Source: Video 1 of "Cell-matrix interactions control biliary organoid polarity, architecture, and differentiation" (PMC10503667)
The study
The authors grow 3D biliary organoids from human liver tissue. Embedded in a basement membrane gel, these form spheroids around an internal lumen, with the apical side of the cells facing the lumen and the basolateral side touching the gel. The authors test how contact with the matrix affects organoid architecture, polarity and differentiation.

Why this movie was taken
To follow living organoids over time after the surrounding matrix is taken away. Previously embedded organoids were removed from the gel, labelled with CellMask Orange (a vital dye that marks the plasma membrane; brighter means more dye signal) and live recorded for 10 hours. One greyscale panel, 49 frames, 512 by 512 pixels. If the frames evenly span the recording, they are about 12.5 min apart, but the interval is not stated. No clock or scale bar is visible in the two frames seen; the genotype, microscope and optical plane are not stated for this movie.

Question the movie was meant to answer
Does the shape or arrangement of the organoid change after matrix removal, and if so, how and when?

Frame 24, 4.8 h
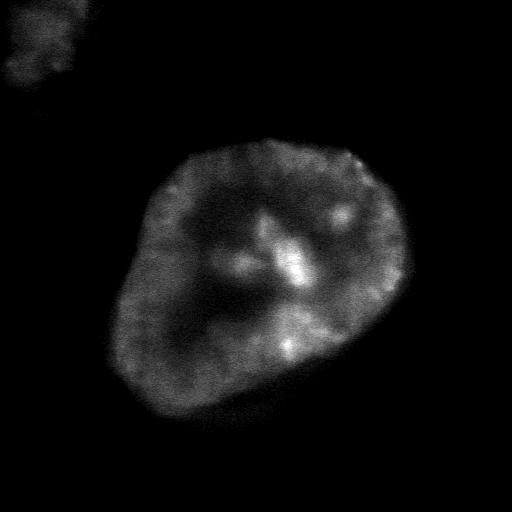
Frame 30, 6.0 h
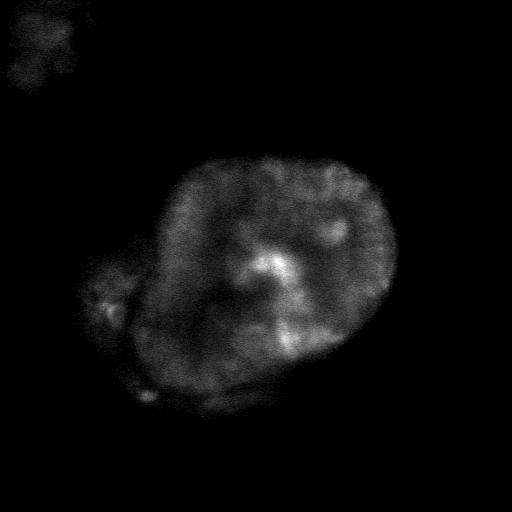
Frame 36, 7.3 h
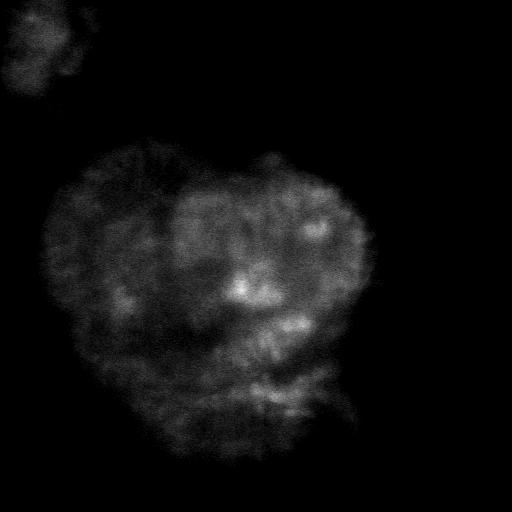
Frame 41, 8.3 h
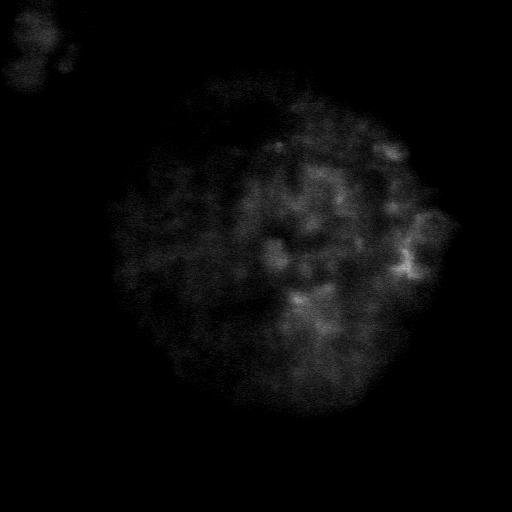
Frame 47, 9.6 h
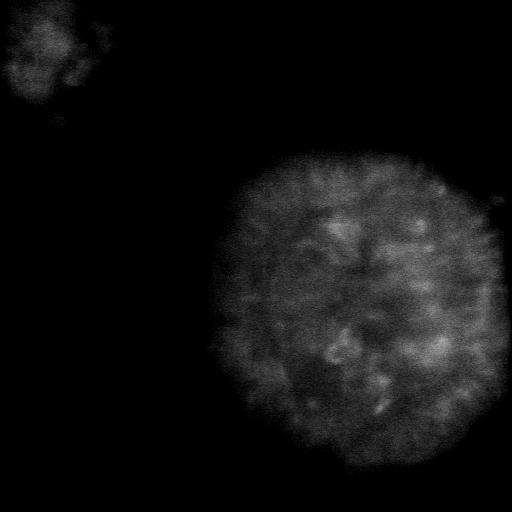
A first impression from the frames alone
A second epithelial layer wraps the still recognisable original wall within about 2.5 h, after about 5 h of slow change. Seen: slow contraction to about 5 h, a small body outside the long side at 5.4 h, a broad cupping layer by 6.5 h, and near enclosure by 8.1 h. The old epithelium stays visible inside as a distinct bright body for much of this time. Known: everting cysts and enteroids can turn out as a unit through an opening. Inference: part of the sheet may have everted early and then engulfed the rest, like a cuff rolling over a sleeve. The long delay followed by rapid spreading suggests a threshold or snap-through (an elastic shell passing a barrier), or slow loss of residual basement membrane. The opening is never seen, so a tilt or a hidden lobe remains possible.

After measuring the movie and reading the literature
Gel-freed bile duct organoid turns inside out
In one filmed human bile-duct organoid freed from its gel, the hollow body first shrinks faster and faster from one end, then a fainter second cell layer appears outside it and spreads around it, most likely because the organoid turns itself inside out through a hole that the camera never saw.

What cannot be tested comes first. This is one organoid in one optical plane (1 of 1), with no polarity marker, no filmed control and no repeat in the two other movies. The opening and the joint between the two layers are never seen.

When a hollow bile-duct organoid is taken out of its gel, its inner, apical face ends up outside. The first reader is right that two layers are visible on the way. For about twenty frames the cyst changes slowly. Its left wall then retreats two to several times faster: from 0.4-1.4 to 2.5-4.0 px per frame in 5 of 5 row bands at one threshold, and in the 3 of 5 bands that were usable at a stricter one. Only afterwards, at frame 27, does a small body appear outside the left wall. By frame 31 it is a crescent, parted from the old wall by a thin cleft, with cell-like striations. By frames 39-40 the outline is nearly round.

While this layer grows, the far edge of the old body pulls back in 16 of 16 measurement settings, and the body narrows in 3 of 4 row bands; the lowest band could not be measured. The neighbour is steady, so a stage or focus jump does not explain it.

The best reading is ordinary eversion, with a turned sheet passing over the remaining cyst. That outer growth and inner shrinkage coincide is seen; that one becomes the other is inferred. A lobe everted earlier out of plane remains the main rival. Faint signal lies beside the long side from frame 2, although it partly follows overall brightness, and a turn out of plane could narrow the section too. A sudden snap is not supported, because shrinkage accelerates first; the cause is untested.

The hours are uncertain: the methods give 5 min for 10 h, about 121 frames, yet the file has 49, while the bacterial movie, described as 20 min for 16 h, has 122.

The authors already describe this movie as folding, invagination and inside-out eversion. Figs 1 and 5 and Supplementary Figs 1-6 show end states, counts or expression, not this stage. The nearest paper, on human enteroids, reports eversion as a unit after matrix removal. In MDCK cysts laser ablation triggers eversion, and Volvox embryos roll in the same geometry.

What is left is modest: a live two-layer stage in one biliary organoid. Whether the sheet truly rolls outward over the cyst, rather than the cyst folding inward, needs 3D recording of many.

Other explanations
1. A lobe that had already everted out of plane, brought into the plane by tilt or rolling: about 20% as the whole explanation, and likely as a contributor. For: faint outside signal from frame 2, detached first patch, whole object later moves about 130 px, and an out-of-plane turn could narrow the section. Against: far edge retreats while near edge holds still, neighbour steady.
2. A second organoid drifting in and draping or fusing: about 6%. For: dimmer, first seen detached. Against: conforms to the old wall, old body shrinks meanwhile, one compact object remains.
3. Focus, stage or display artefact: about 2%. Against: steady neighbour, layer persists through brightness swings, far-left box empty before.
4. Death or shedding: about 2%. For: bright debris. Against: ordered texture and compact final outline.
5. Elastic snap-through as the timing cause (sub-question): about 10%; acceleration precedes the outer layer, and the frame interval is unknown.

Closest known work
Nearest: PMC6391775 (Co 2019; opened). Human enteroids after matrix removal evert as a unit in DIC time-lapse (30-min frames), expel luminal contents; intermediates in suspension imaged at 6-8 h. Same process; differs in tissue and, in the passages read, in not describing an outer sheet spreading over a persistent inner cyst.
PMC13405224 (J Cell Sci 2026; opened): MDCK/Caco-2 cysts evert after RhoA activation; proposed order is broken cell-cell adhesion and lumen collapse, then alpha6beta4-laminin-dependent collective movement. Laser ablation triggered eversion in 4 of 5 wild-type and 0 of 9 alpha6-knockout cysts, so the reader's laser-cut test is already in print. It cites Narayanan 2023 (surface-energy model), not found by search and not read.
PMC3324393 (Volvox; opened): in type A inversion the sheet curls outward and backward over the contracting posterior half. Same geometry in an alga; analogy only.
PMC10307727, PMC10849783, PMC13286972 (opened): polarity reversal in pancreatic, canine intestinal and oviductal organoids; no two-layer live sequence in the passages read.
Left as new: only the live view of a two-layer intermediate in one biliary organoid, with contraction accelerating beforehand.

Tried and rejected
Automatic inner/outer area split: leaked, discarded. Width of the old body in rows 250-280: failed. Wall speed at threshold 0.5: 2 of 5 bands unusable. Fixed-box intensities: confounded by brightness and motion. Corner registration failed on a software argument, replaced by centroid and correlation. Early haze as proof of a hidden lobe: not accepted, since it partly follows brightness. Snap-through as a special cause: not supported. Stage or focus jump: rejected for frames 24-40. Exact hours: unverifiable.

